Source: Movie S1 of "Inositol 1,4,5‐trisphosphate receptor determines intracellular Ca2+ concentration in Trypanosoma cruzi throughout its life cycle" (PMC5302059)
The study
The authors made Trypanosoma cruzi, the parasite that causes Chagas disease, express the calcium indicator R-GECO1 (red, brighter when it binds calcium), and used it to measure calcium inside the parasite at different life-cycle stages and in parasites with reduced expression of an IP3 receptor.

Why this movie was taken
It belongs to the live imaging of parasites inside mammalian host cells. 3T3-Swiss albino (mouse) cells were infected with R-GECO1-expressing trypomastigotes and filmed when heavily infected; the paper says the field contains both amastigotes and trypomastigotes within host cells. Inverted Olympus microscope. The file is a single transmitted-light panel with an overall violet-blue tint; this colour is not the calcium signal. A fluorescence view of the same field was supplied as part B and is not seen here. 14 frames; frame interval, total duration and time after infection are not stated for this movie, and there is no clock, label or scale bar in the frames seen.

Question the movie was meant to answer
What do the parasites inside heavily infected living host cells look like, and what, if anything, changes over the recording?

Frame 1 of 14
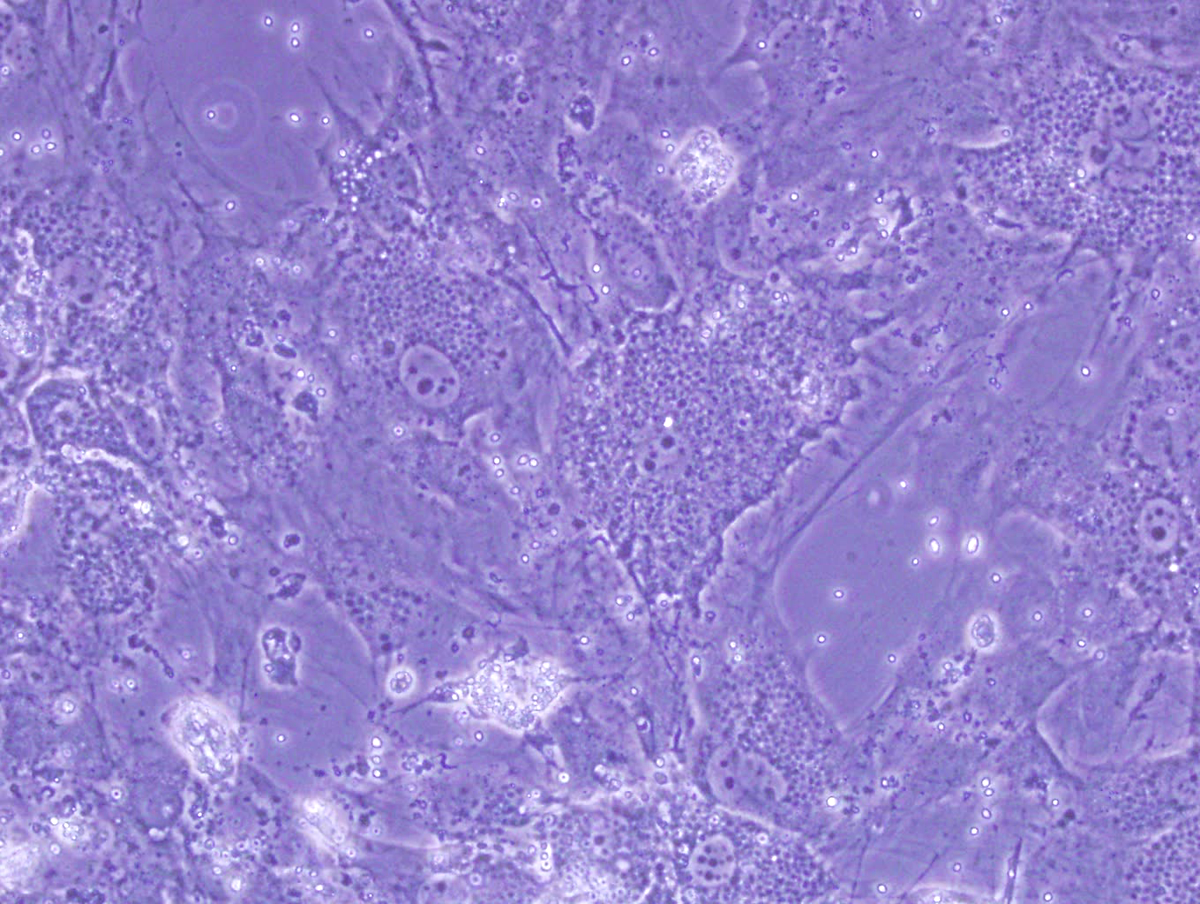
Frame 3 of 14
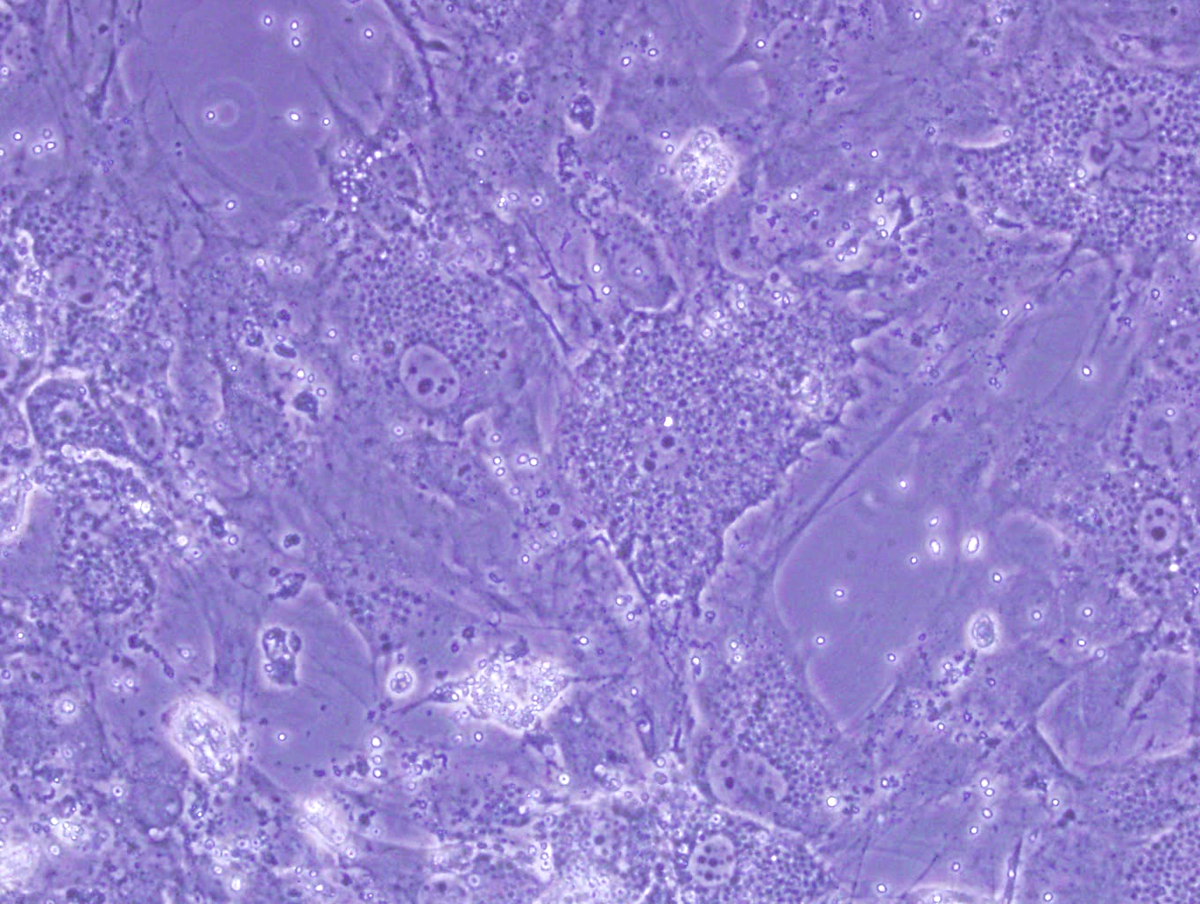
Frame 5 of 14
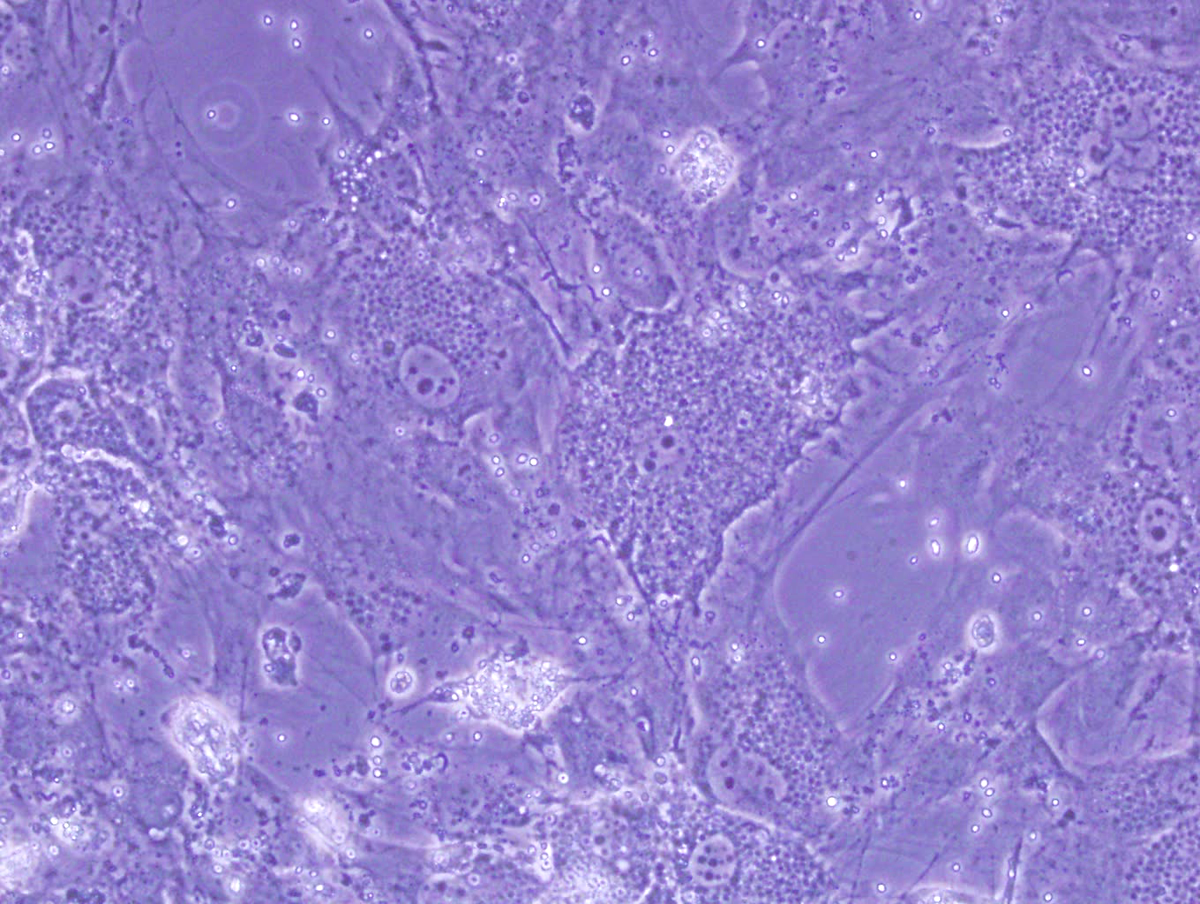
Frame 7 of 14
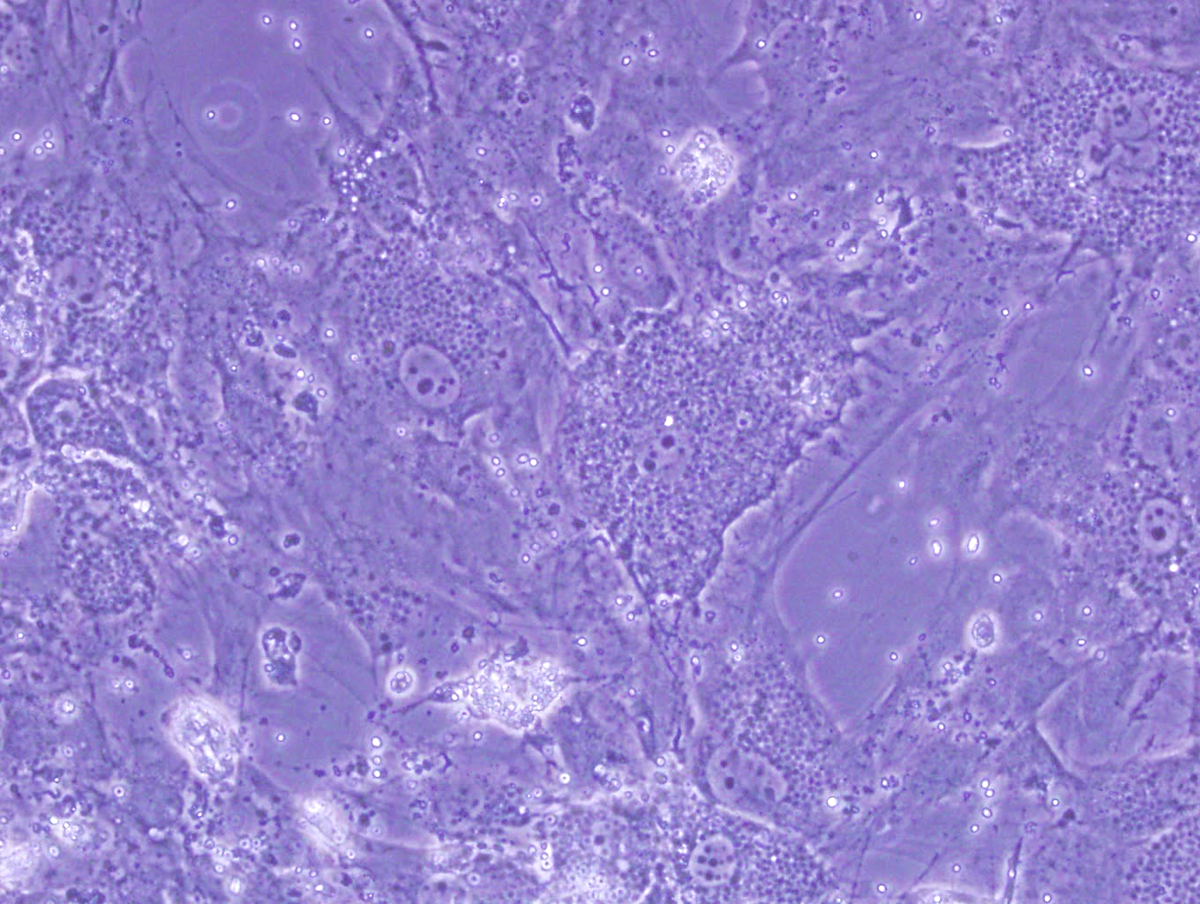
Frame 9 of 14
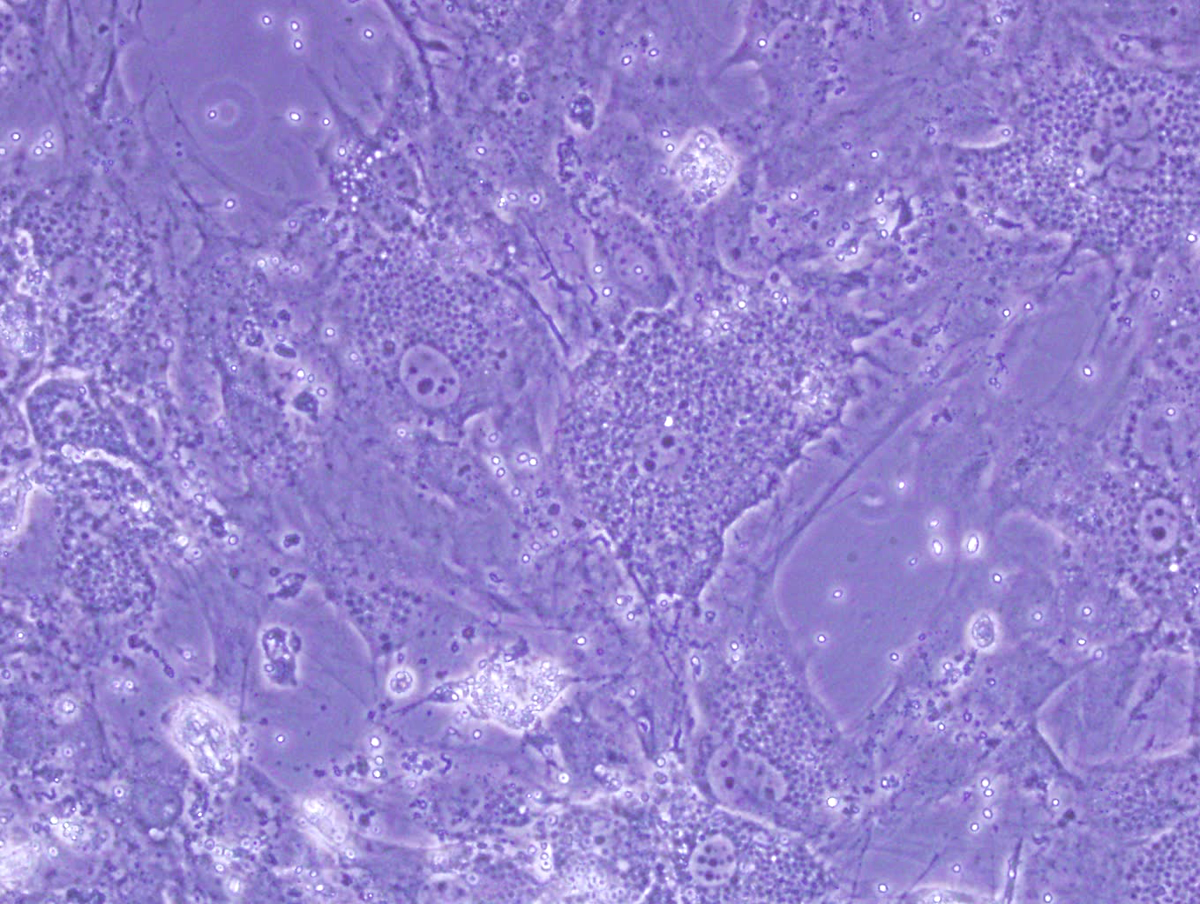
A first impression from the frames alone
One host cell lets its round contents wander while neighbouring nests stay fixed. Seen: the central cell's round bodies shift in small unrelated steps and slowly lose their arrangement, while the amastigote-like bodies in the neighbouring cells keep their neighbours. The central cell's contents also look coarser and less regularly packed. Established: T. cruzi amastigotes grow free in the cytosol, so host cytoplasm and crowding should set how firmly they are held. Inference: this host cytoplasm has become fluid, through cytoskeleton loss, host cell death or stirring by short parasite flagella. The earlier summary reports dimmer, patchier R-GECO1 in this cell, which would fit a failing cell, but that view is not seen here. The background does not explain a switch between held and mobile contents.

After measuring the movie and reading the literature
One infected cell's parasites move; neighbours' mostly stay still
In one heavily infected mouse cell the parasites jiggle and trade places while those in neighbouring cells stay fixed or loosen only slightly, and the paper already explains this cell as one filled with moving trypomastigotes, the motile stage that later bursts out.

Trypanosoma cruzi multiplies in the host cytosol as round amastigotes, which then turn into motile trypomastigotes that break out. The first reader saw one packed cell whose contents wander while neighbouring nests stay put, and proposed that this host's cytoplasm had become fluid.

The cause cannot be tested in these files: there is no stage marker, host dye or frame interval. What can be tested is the motion, and it is real. The field does not drift or defocus. Across 14 parasite-packed regions, 1 is strongly mobile, 2 loosen weakly and 11 stay almost fixed. In the central cell, mean squared displacement reaches 7.2 px^2 over eight frames, against 0.3-0.5 in the three large still nests and 1.9-2.6 in the two weak cases. Only 30% of starting positions are still occupied at the end, against 91% and 95% in the two nests the first reader chose. A map of texture change shows the whole cell except its nucleus. The fluorescence movie shows red parasite spots wandering in the same cell, which argues against host vesicles; it is the same cell and not a replicate.

The fluid-host reading is not supported. Bodies step independently, so there is no stirring flow, and the nucleolus stays put. That does not exclude a softer cytoplasm, but nothing here demonstrates one.

The source paper already gives the ordinary explanation. Fig 2B marks the oval-nucleus nest as amastigotes and this cell as trypomastigotes, and its legend says the trypomastigotes move intensely; the text gives them lower calcium. This is indeed the dimmest of the 14 regions. PMC8262949 later showed intense trypomastigote movement inside intact host cells before egress, with falling host F-actin, so host changes may accompany the stage change.

Several measurements do not fit neatly. The bodies look round, so slender trypomastigotes are not resolved, and the axis ratio does not separate this cell from left-edge nests. Outside this cell, dimness does not predict mobility. The brightest third of its spots also wanders, 10.9 px^2 over eight frames against 15.8 for the dimmest third. That could mean intermediates or jostled amastigotes, but overlapping bodies and unsynchronised channels leave it open, and mixed stages in one cell are known from PMC7112235.

Verdict: observation confirmed for one cell in one field, host-fluidity reading not supported, contrast already in the source paper. Interest is low.

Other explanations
1) Host cytoplasm made fluid by cytoskeleton loss. For: F-actin falls in infection and is disrupted near intracellular trypomastigotes (PMC8262949). Against, weakly: nucleus fixed and no collective flow, neither of which excludes softening. About 0.1 as sole cause; plausible as a contributor; untested. 2) Host cell dying or leaky. For: scalloped border, dim signal. Against: border and nucleus stable, and published cells full of motile trypomastigotes keep membrane integrity until egress. About 0.05; untested. 3) Amastigotes moved by their beating short flagella (PMC10128032). Against: amastigote nests in the field do not move. About 0.05. 4) Host vesicles: against, the fluorescent parasite spots in this cell also wander, though individual dark bodies could not be matched to spots. 5) Drift, focus or noise: excluded.

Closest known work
PMC5302059 (opened): same cell and same contrast, explained by stage; lacks only tracking. PMC8262949 (opened, passages): intense movement of trypomastigotes inside intact host cells just before egress (Video S1), falling F-actin, membrane intact until rupture, and amastigotes and intermediates sometimes released too; Vero cells, with host markers. PMC7112235 (opened, passages): dividing amastigotes, epimastigote-like forms and trypomastigotes in one cell. PMC10128032 (opened, passages): amastigote flagellum beats in host cells, measured at the tip. PMC11510640 (opened, passages): intermediate forms in intracellular trypomastigogenesis. PMC10470501 and PMC4534300: seen in search only, not opened. Left as new: only the tracking numbers and the finding that bright spots in the mobile cell also wander.

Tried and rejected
Matching bright-field bodies to red spots frame by frame: no peak at zero offset in four regions tested, so the movies cannot be paired body by body. The brightness split did not print in a check and was rerun within the red movie alone. A check returned nothing and was rerun as a check. Red-spot tracking in still nests has a floor of about 1-1.4 px^2 per step. Axis ratio as a stage test: not decisive. Brightness as a predictor of mobility over 14 regions: holds for the central cell only. Small hand-placed boxes on dim spots were partly misplaced and are superseded by a check. Physical diffusion values were not attempted because no frame interval is given.

